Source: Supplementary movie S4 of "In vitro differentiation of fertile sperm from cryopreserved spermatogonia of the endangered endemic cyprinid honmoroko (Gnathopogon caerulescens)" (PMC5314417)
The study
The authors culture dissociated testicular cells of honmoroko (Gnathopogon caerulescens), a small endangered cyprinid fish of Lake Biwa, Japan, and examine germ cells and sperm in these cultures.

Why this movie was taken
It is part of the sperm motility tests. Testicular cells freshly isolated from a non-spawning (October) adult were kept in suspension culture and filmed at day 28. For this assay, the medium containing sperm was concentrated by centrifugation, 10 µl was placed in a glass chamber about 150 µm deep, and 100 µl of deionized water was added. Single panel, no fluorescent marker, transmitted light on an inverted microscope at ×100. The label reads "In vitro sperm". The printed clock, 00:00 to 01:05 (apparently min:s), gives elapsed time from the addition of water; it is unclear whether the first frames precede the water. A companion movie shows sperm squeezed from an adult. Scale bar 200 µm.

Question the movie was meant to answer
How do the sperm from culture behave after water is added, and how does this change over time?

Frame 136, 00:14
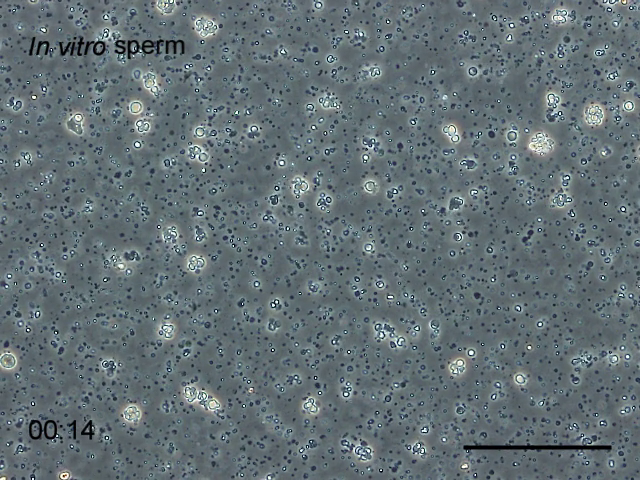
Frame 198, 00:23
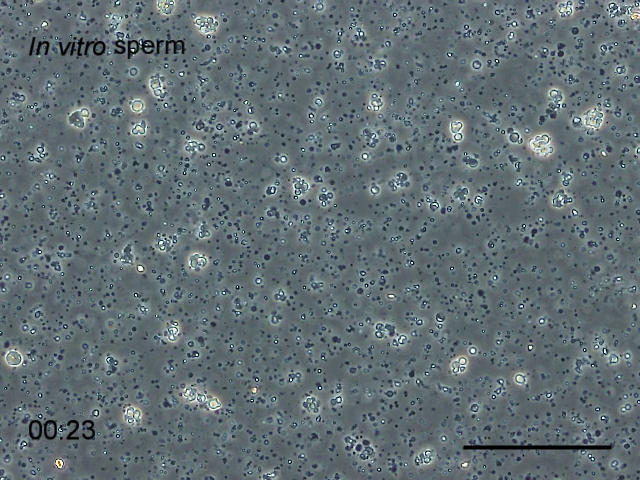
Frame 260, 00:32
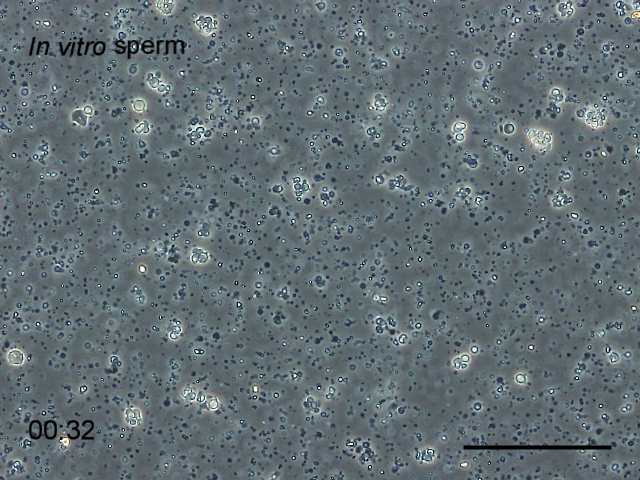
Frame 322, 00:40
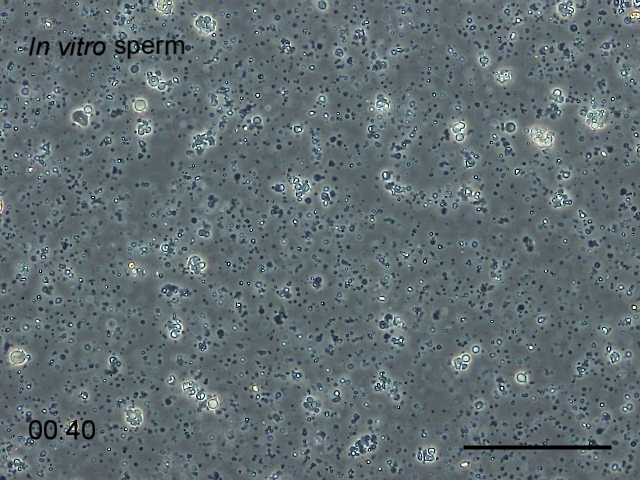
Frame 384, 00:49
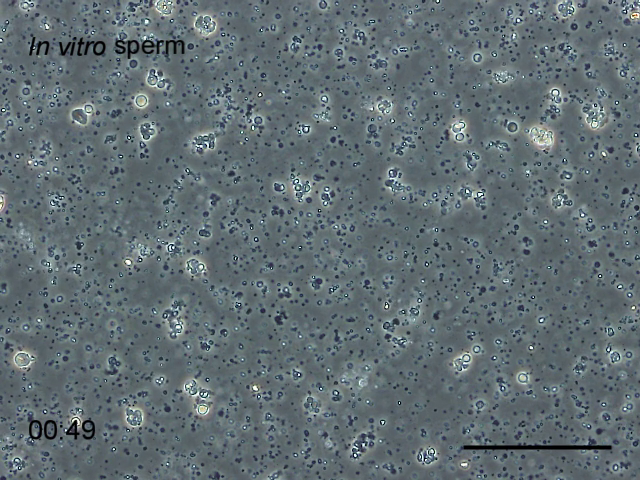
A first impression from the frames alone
Small dark bodies seem to go from an even scatter to clumps and files with emptier ground between them. Seen in frames: around 00:01-00:05 the small dark bodies are spread fairly evenly. From about 00:20 many lie in dark clumps, rows and fringes around larger groups, with barer patches between, and this persists after stirring fades. Inference: activated or damaged sperm may agglutinate, or cells lysed in near-pure water may release sticky DNA that catches neighbours. Clumping would remove sperm from the free-swimming pool, so low free motility need not mean a weak axoneme. Settling into one focal layer could mimic part of this, because it makes more bodies visible and so more overlaps. I did not measure the clustering.

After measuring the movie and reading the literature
Dark clumps grow after water; sticking not shown
After water is added to cultured fish testis cells, the dark pattern becomes coarser and bright cells lose their bright outline, but the film cannot tell whether the dark clumps form by cells coming together or by cells swelling and darkening, and it shows no clear sticking of sperm-sized bodies to one another.

What cannot be settled comes first: why the dark clumps grow. When I tracked the densest final groups backward, only 5 of 13 stood out from random places at frame 85, and they did not lose brightness. So the film does not show that most clumps were there already and only darkened, although 11-12 of 16 looked so by eye on weaker tracks. Nor does it show that they form by sticking, because picking dense places at the end and tracker slip would produce the same backward decline.

The visual change itself is real in this one film. Dark-area variation rises from 0.32 to 0.46, barer ground from 1.2% to 3.5%, and large dark patches from 2 to 30. Random placement of the same blobs reproduces about 70% of the rise, but that test treats touching cells as one blob and cannot see gathering into contact. The scatter of about 1900 dark spots hardly changes, apart from a small excess of close pairs at the end. Tracked small bodies formed 78 contacts and lost 84. After frame 200, tracks ended beside a partner 695 times and began beside one 644 times, a lean to merging within counting noise. A modest gathering, of the order of my planted 10-20%, remains possible.

The firmer result concerns bright cells: 19 of 27 tracked bright objects lost over half their brightness, against 2 of 27 when bright objects were picked late and traced back. Their gain in dark area is weak, since 9 of 16 random patches also gained. Swelling or leakage in near-pure water is the likely cause, but it is inferred. Fine detail also declines over the film, so slow focus change may add to it. I did not identify the cells; many clump members look larger than sperm heads.

Squeezed sperm in the companion film show no excess of close pairs, but they are far sparser and lack immature and somatic cells. That argues weakly against sperm agglutination and does not test capture by damaged neighbours.

The paper reports slower, less straight swimming, measured in the first 10 s, and neither clumping nor darkening. Hypotonic depletion of germ cells is known from mouse cultures, and dead cells looking darker from tissue preparations. What is left is an ordinary osmotic effect in a crude cell mixture plus an unresolved, small gathering. Isotonic dilution, a viability dye and DNase would decide it.

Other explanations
1. Gathering by current and settling: about 30% as main cause. For: object cover around 13 final groups rises 0.36 to 0.56; 48 px patchiness is up by frame 90; drift of about 3 px per 3 frames at frame 60 falls to 0.1-0.4. Against: spot count and scatter flat; picking dense places at the end and tracker slip also make cover fall backwards; early dark groups lose cover forwards, 0.46 to 0.31 (9 of 30 kept).
2. Slow focus change: about 15% as main cause. For: fine/mid spatial power falls 0.37 to 0.14. Against: small sharp dots persist by eye. Larger blobs alone also lower fine power.
3. Sperm agglutination: about 5%. Against: 78 contacts formed, 84 lost; no excess of close pairs in S5 (neighbour below 10 px 0.281 v 0.347 expected at 491). For: S5 nearest-neighbour ratio 0.91±0.04 at 491 at the stricter threshold, a weak lean to closeness; merging lean in a check.
4. DNA or other sticky release from damaged cells: about 10-15% for a local contribution. For: about 4 of 16 clumps look newly gathered, some hazy. Against: no entwining strands resolved. No DNA stain or DNase: untested.

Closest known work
Nearest opened: PMC11942298 (passages), hypotonic shock used to deplete germ cells in mouse testicular cultures. Same: testicular germ cells harmed by hypotonic medium. Different: mouse, adherent, no film or clumping measure in what I read. PMC4888249 (passages): in dissociated brain tissue live cells are shiny, dead ones darker, spilt DNA forms semi-translucent strands entwining cells; darkening fits, strands not seen. PMC5314417 (source, opened): same assay, effect not reported. PMC7463926, PMC8490572 (abstracts only): mammalian sperm agglutination. PMC8997045 (abstract only): distilled water swells cat sperm. Left as new: only a description in one film of honmoroko culture cells losing refractility and the dark pattern coarsening. Nine searches found no paper on clumping of cultured fish sperm after water.

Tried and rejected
My first conclusion, that most clumps were existing bright groups turning dark, was tested by tracking both ways and narrowed. S5 at main-movie thresholds found no bodies, redone at lower thresholds; its early counts gave low neighbour ratios (0.65-0.73, frames 90-136), read as fixed marks and not used. Optical-flow divergence shows no consistent inward flow (mean within ±0.001) but is blind to capture of single cells. A check returned nothing and was split into checks. Looser contacts (20 to 15 px) also show no net gathering: 165 formed, 190 lost over 60-frame windows. Trackers keep only 9-20 of 30 groups and 16-19 of 36-40 random patches.

